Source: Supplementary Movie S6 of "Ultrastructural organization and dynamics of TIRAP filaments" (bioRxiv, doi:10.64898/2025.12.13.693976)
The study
The authors examine how human TIRAP, an adaptor protein in Toll-like receptor signalling, assembles, and what its N-terminal phosphoinositide-binding motif and membrane lipids do in this. They use cryo-EM, artificial membranes and cell imaging.

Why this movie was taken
It belongs to a cell-free series comparing bilayers with and without PIP2, at two protein concentrations. Purified full-length His6-TIRAP (10 µM), labelled with 1 µM Dy547-trisNTA, was applied to a glass-supported bilayer of DOPC:PIP2 (95:5 mol%) and imaged by TIRF at 37°C, one frame per second for 400 s. This is a processed version, not raw fluorescence: a trained classifier separated elongated structures from background, these were reduced to centrelines (skeletonized), and centrelines were summed in 50-frame bins. Orange-yellow therefore marks detected structures; within a bin, brighter means detected at that position in more frames, not necessarily more protein. Black is background. Single panel, printed clock from 50 to 400 s, about 50 s per step. Scale bar 2 µm.

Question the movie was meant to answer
How do the number, length and arrangement of detected TIRAP structures on a PIP2-containing membrane change, if at all, over 400 s?

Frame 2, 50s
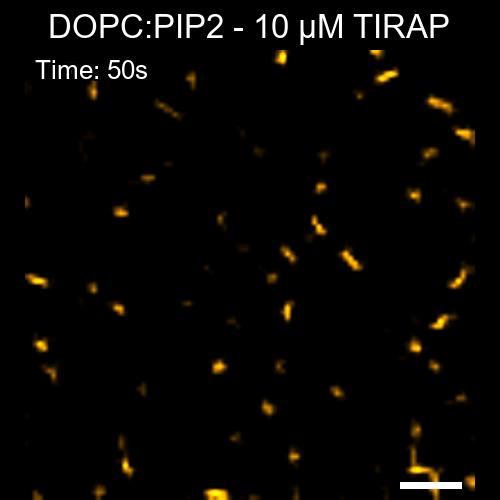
TIRAP is the adaptor that links activated Toll-like receptors such as TLR2 and TLR4 to MyD88. Its N-terminal motif binds phosphoinositides, including PIP2 (PMC5320522), and holds it at the inner face of the plasma membrane, while its C-terminal TIR domain can pack against other TIR domains; in earlier work, isolated TIRAP TIR domains formed filaments in vitro (PMC8110528). Here receptor and MyD88 are absent, leaving only purified TIRAP and a fluid DOPC bilayer with 5% PIP2, so the experiment asks what protein and lipid can assemble by themselves.

The membrane starts almost bare, with a single detection at 0 s, and within 50 s TIRAP has formed many separate assemblies on or close to it. Several dozen are scattered across roughly 14 µm of bilayer, nearly all of them compact spots or short rods under 1 µm, with no shared orientation. One longer, sharply bent structure could be a single assembly or neighbours touching end to end. Many dispersed structures would fit nucleation at many sites, although preformed oligomers landing from solution would look similar. PIP2 may concentrate the protein, but it is not needed for this first step: the companion PIP2-free bilayer carries a similar number of short structures at 50 s. The strongest structures stayed in place through much of the bin; the faint ones were detected only briefly, because they arrived late, moved, detached or lay near the classifier's threshold. Whether they elongate, multiply or join is still open.

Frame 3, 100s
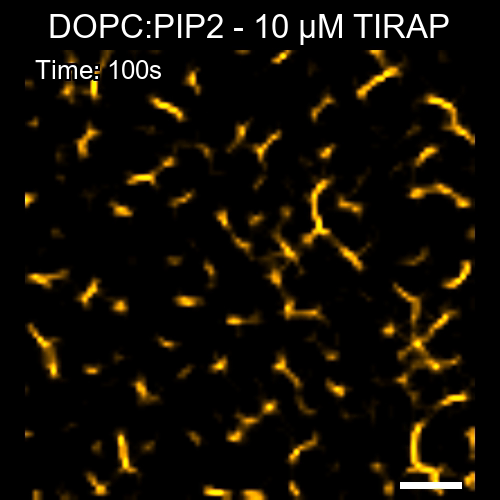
TIRAP assemblies are now lengthening and connecting while new ones keep appearing, so nucleation and growth overlap. Many structures from the first bin persist in place and have become parts of longer ones. Near the centre, a spot, a bent piece and a rod that were separate now form one forked line over 3 µm long. Toward the right edge, former neighbours are bridged into arcs, and one compact spot has become a hub with several arms. Gaps of about 0.5–1 µm closed within one bin, probably as TIRAP from solution or the membrane added to ends through TIR–TIR contacts, though short oligomers docking end to end would also fit.

The forks need not be true branches: filaments that touch or cross would give the same centrelines, and brightening gaps could simply have passed the detection threshold. Growth is uneven, since several spots have stayed short. New structures also occupy formerly empty membrane, so assembly sites are not yet used up.

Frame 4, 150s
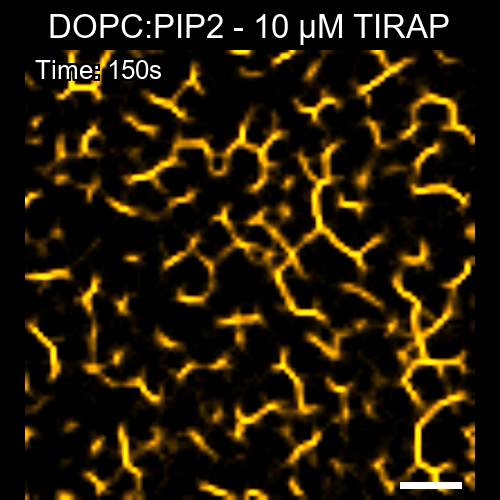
TIRAP is shifting from scattered assemblies toward a loose, partly connected network, mainly by extending and linking what is already there. The central fork now joins a formerly separate L-shaped piece below it, giving a continuous path of about 7 µm, and rods and spots to its upper left have merged into a winding chain of similar length. Toward the lower left, a rod and a spot nearly 2 µm apart are bridged by a line detected in fewer frames, as expected if TIRAP filled the gap during this bin.

Many older segments keep their positions, so wholesale drifting together is unlikely; continued addition at ends, or docking of small oligomers, fits better. Multiple membrane contacts probably hold them in place. At one central junction a rod continues past the meeting point, favouring crossing or side contact over branching. A new rod over 1 µm long in formerly empty membrane shows that new assemblies still form, while a short rod beside the fork has barely lengthened.

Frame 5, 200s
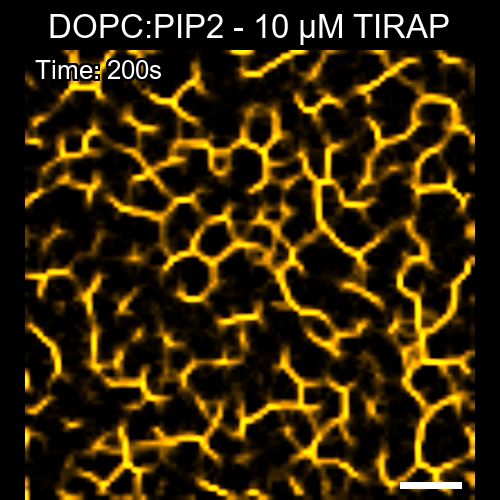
TIRAP assemblies are now closing into loops, so the loose network is becoming a mesh. As growing ends crowd the membrane, each is more likely to meet an existing structure than to extend into empty space. Near the centre, two arcs joined to complete a ring about 1–1.5 µm across, and lower down the end of the long path met the V-shaped piece beside it, enclosing a small eye. Toward the lower left, a rod and its neighbour over 2 µm away are now linked by a nearly straight line, probably by TIRAP adding within the gap.

Growth remains uneven: the C-shaped piece below the central ring is still open, and a short rod nearby has hardly lengthened. In the upper left, a new line crosses the winding chain while one of that chain's older links has faded, so connections may be reversible, or that link was only a near-touch. Crowded neighbours could also be fused by the centreline analysis, so a closed loop need not mean continuous protein contact.

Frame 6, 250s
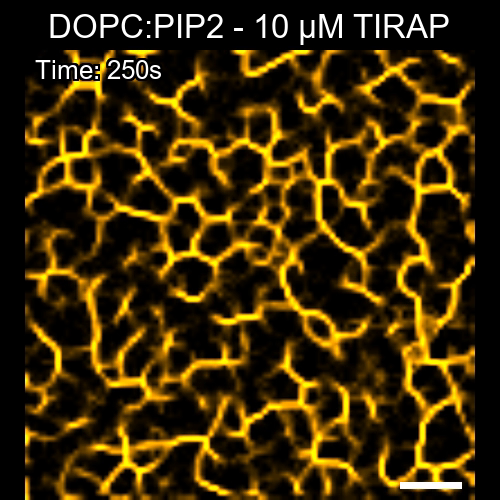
TIRAP is now consolidating a polygonal mesh: mostly new links between existing assemblies, with fewer pieces left isolated. The rod below the central fork, which had lagged until now, has been joined across a gap of nearly 1 µm to the long central path. To the lower left, two short fragments have become one rod of about 1.5 µm meeting the existing framework, and faint connections nearby are detected in more frames. Slow growth therefore did not mean these pieces were incapable of extending, so local supply of TIRAP or a docking partner may have limited them.

The detected mesh also remodels. A small loop in the upper-left chain has opened, and a rounded arch in the upper right has given way to straighter links, while many neighbouring strands kept their positions. These two changes are weak evidence for broken contacts: in the companion fluorescence movie of the same field, TIRAP signal stays at the loop and falls only slightly along the arch, so shifting centrelines in a filling layer explain them at least as well as reversible contacts or local sliding. The C-shaped piece is still open, so proximity alone does not ensure closure.

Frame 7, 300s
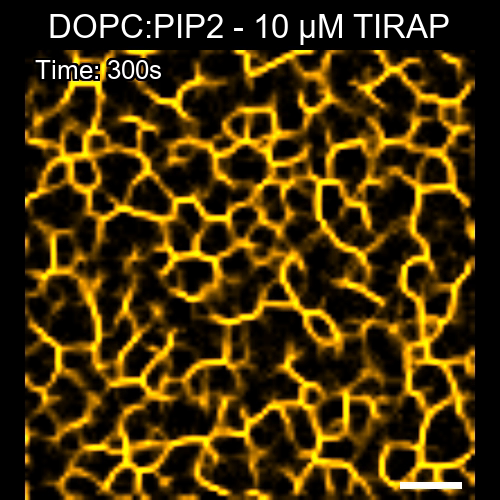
TIRAP is still closing its mesh into separate compartments, now mostly by short links between neighbouring strands while the main framework holds its position. These links matter for connectivity: most remaining pieces have joined, so one network now holds roughly nine tenths of the detected length, against a little over half at 250 s. At the lower right, a U-shaped strand has met the adjacent polygon and completed a ring about 1 µm across. An arch above the centre has gained a curved side arm, giving two adjoining compartments. The C-shaped piece below the central ring is nearly closed, so its closure was probably delayed rather than blocked. Near the bottom, a link of just over 1 µm joins the lower-left framework to its right-hand neighbour.

Such bridges fit continued TIRAP addition or docking at ends close to existing strands. Some links weaken: the curved arm beside the small eye has largely faded and a diagonal link near the long bent central strand is detected in fewer frames. In the companion fluorescence movie TIRAP signal drops under the arm but hardly changes under the diagonal, so the first is probably a real local loss or shift and the second a dip around the detection threshold. Stable main strands beside these weaker links suggest that multiply anchored stretches persist best.

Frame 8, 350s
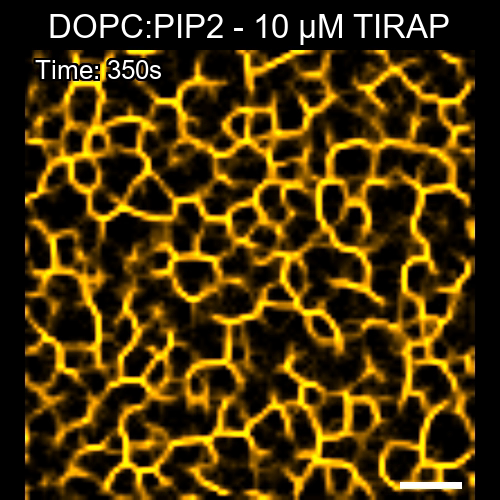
TIRAP's mesh is now rearranging more than expanding: detected length rises only about 4%, strands close new compartments while a few links weaken, and no clearly separate new rod appears. In the upper left, an arched strand has reached the small ring beside it and enclosed a compartment, and nearby a gap of well under 1 µm has closed to make one continuous strand. In the upper right, weakly joined pieces now form one smooth arch about 5 µm long. Below it, a hooked side arm has completed a ring against the long bent strand, partly through a link detected in only some frames. The C-shaped piece below the central ring has closed too, with its left side now lying further inward, so closure here involved a shifted or replaced strand as well as a filled gap.

Weakening accompanies these gains, but on a small scale, since about 95% of the earlier framework is kept. The left wall of the compartment beside the central ring has become diffuse, and part of the long lower-left line is detected in fewer frames. TIRAP fluorescence in the companion movie of the same field falls only slightly under the diffuse wall, which fits small lateral movement or a threshold effect better than outright loss. Probably TIRAP addition and docking still outweigh detachment or sliding, while junctions hold the main framework.

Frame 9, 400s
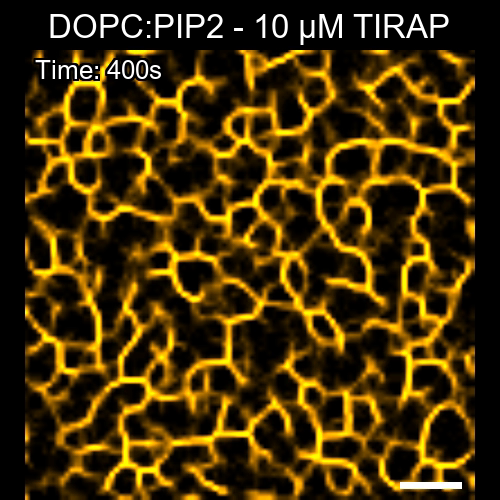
TIRAP's mesh keeps its overall density and framework, so it appears near a plateau with slow turnover of links: about 94% of the previous lines persist, and the roughly 6% lost is balanced by about 6% new. Compartments reopen in the detections: the ring completed at 350 s against the long bent strand has a weaker side, leaving the hook, a cup-shaped compartment left of centre has opened at its lower right, and in the upper left the triangle's diagonal side has faded.

New links offset these. Beside the opened cup, TIRAP now forms a distinct arc over 1 µm long that joins the central path, and in the upper right separate pieces have joined into an arch about 2.5 µm long; TIRAP fluorescence in the companion movie rises along both, so these gains are real. Near the bottom, a stretch that had dimmed is detected in more frames again, restoring a line of about 4 µm.

Reopening is less secure. TIRAP fluorescence is unchanged at the ring's weakened side and only slightly lower at the cup and triangle, so much of it may be detection flicker or sliding. Full-length TIRAP left PIP2 liposomes very slowly in earlier work (PMC5320522), which also makes escape from the membrane within 50 s an unlikely explanation. Over 400 s, scattered short assemblies thus became a connected mesh without receptor or MyD88; in the companion PIP2-free movie they stayed mostly separate, consistent with PIP2 promoting the later growth and joining.

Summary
TIRAP links activated Toll-like receptors to MyD88. Its N-terminal motif binds phosphoinositides, and its TIR domain can pack against other TIR domains. Here, with neither receptor nor MyD88 present, purified TIRAP went from scattered assemblies to a connected mesh on a PIP2-containing bilayer.

The membrane was almost bare at 0 s. By 50 s TIRAP had formed several dozen separate spots and short rods, nearly all under 1 µm. By 100–150 s many had lengthened and linked into paths several micrometres long while new assemblies still appeared, so initiation and growth overlapped. From 200 s strands met and enclosed compartments, and by 250–300 s a polygonal mesh filled the field. At 350–400 s total detected length levelled off while a few links appeared and others weakened.

Earlier structures kept their positions throughout (93–97% of centreline length from one bin to the next), which argues against wholesale drifting together. Probably TIRAP or small oligomers joined at ends and contacts, and crowding then limited further extension. Late turnover is slow and only partly backed by the fluorescence movie of the same field, so reversible contacts remain possible rather than shown.

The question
Largely answered for the detected structures. Their number first increased (about 36 at 50 s, 68 at 100 s, 87 at 150 s), then fell as they merged, so a count of separate objects loses meaning from about 200 s. Total detected length grew from about 12 µm at 50 s to 115 µm at 150 s and 252 µm at 300 s, then stayed near 262 µm. Connected length grew from under 1 µm at 50 s to paths of about 7 µm at 150 s, and one network held over half the length at 250 s and about nine tenths from 300 s. Arrangement changed from isolated and unaligned to polygonal.

Individual filament lengths cannot be read after merging, because centrelines join touching or crossing structures and signals near threshold can flicker. A levelling centreline length may also be partly a ceiling, since lines cannot be resolved arbitrarily close together.

The companion movies suggest what PIP2 and concentration add. Without PIP2, 10 µM TIRAP starts with a similar number of short structures (28 at 50 s) and lengthens, but detected length peaks near 77 µm and no network forms. On PIP2 at 1 µM, fluorescence stays mainly in separate spots. PIP2 therefore seems to promote growth and joining more than the first appearance. These are single fields, and classifier sensitivity may differ between conditions.

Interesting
1. Compartments have a median width of about 1 µm at 350–400 s, the middle half spanning roughly 0.8–1.5 µm. Advancing ends may be captured by existing strands, so initiation density would set mesh size. Low confidence: the lines do follow fluorescence ridges and dark holes are visible in the fluorescence movie, but crowded areas are patchy there, and skeletonizing a patchy layer could also produce polygons. AFM or electron microscopy, and the same classifier run on simulated layers, would test this.

2. A persistent framework coexists with links that strengthen and weaken: the small eye below the centre lasts from 200 to 400 s. Changes in detection follow changes in local fluorescence only moderately, and a ring side that weakened at 400 s kept its fluorescence. Multiply anchored strands may be stabler than single contacts. Low confidence in actual breakage or protein exchange, also because full-length TIRAP left PIP2 liposomes very slowly in earlier work (PMC5320522). FRAP, two-colour TIRAP addition and washout would test it.

3. Strands bend smoothly, including an arch about 5 µm long in the upper right, continuous by 350 s from pieces weakly joined at 300 s, and a shorter one below it joined by 400 s. TIRAP on membranes may be flexible, or arcs may be chains of short rigid oligomers. Low to moderate confidence. Cryo-EM on bilayers and super-resolution curvature measurements could distinguish these.

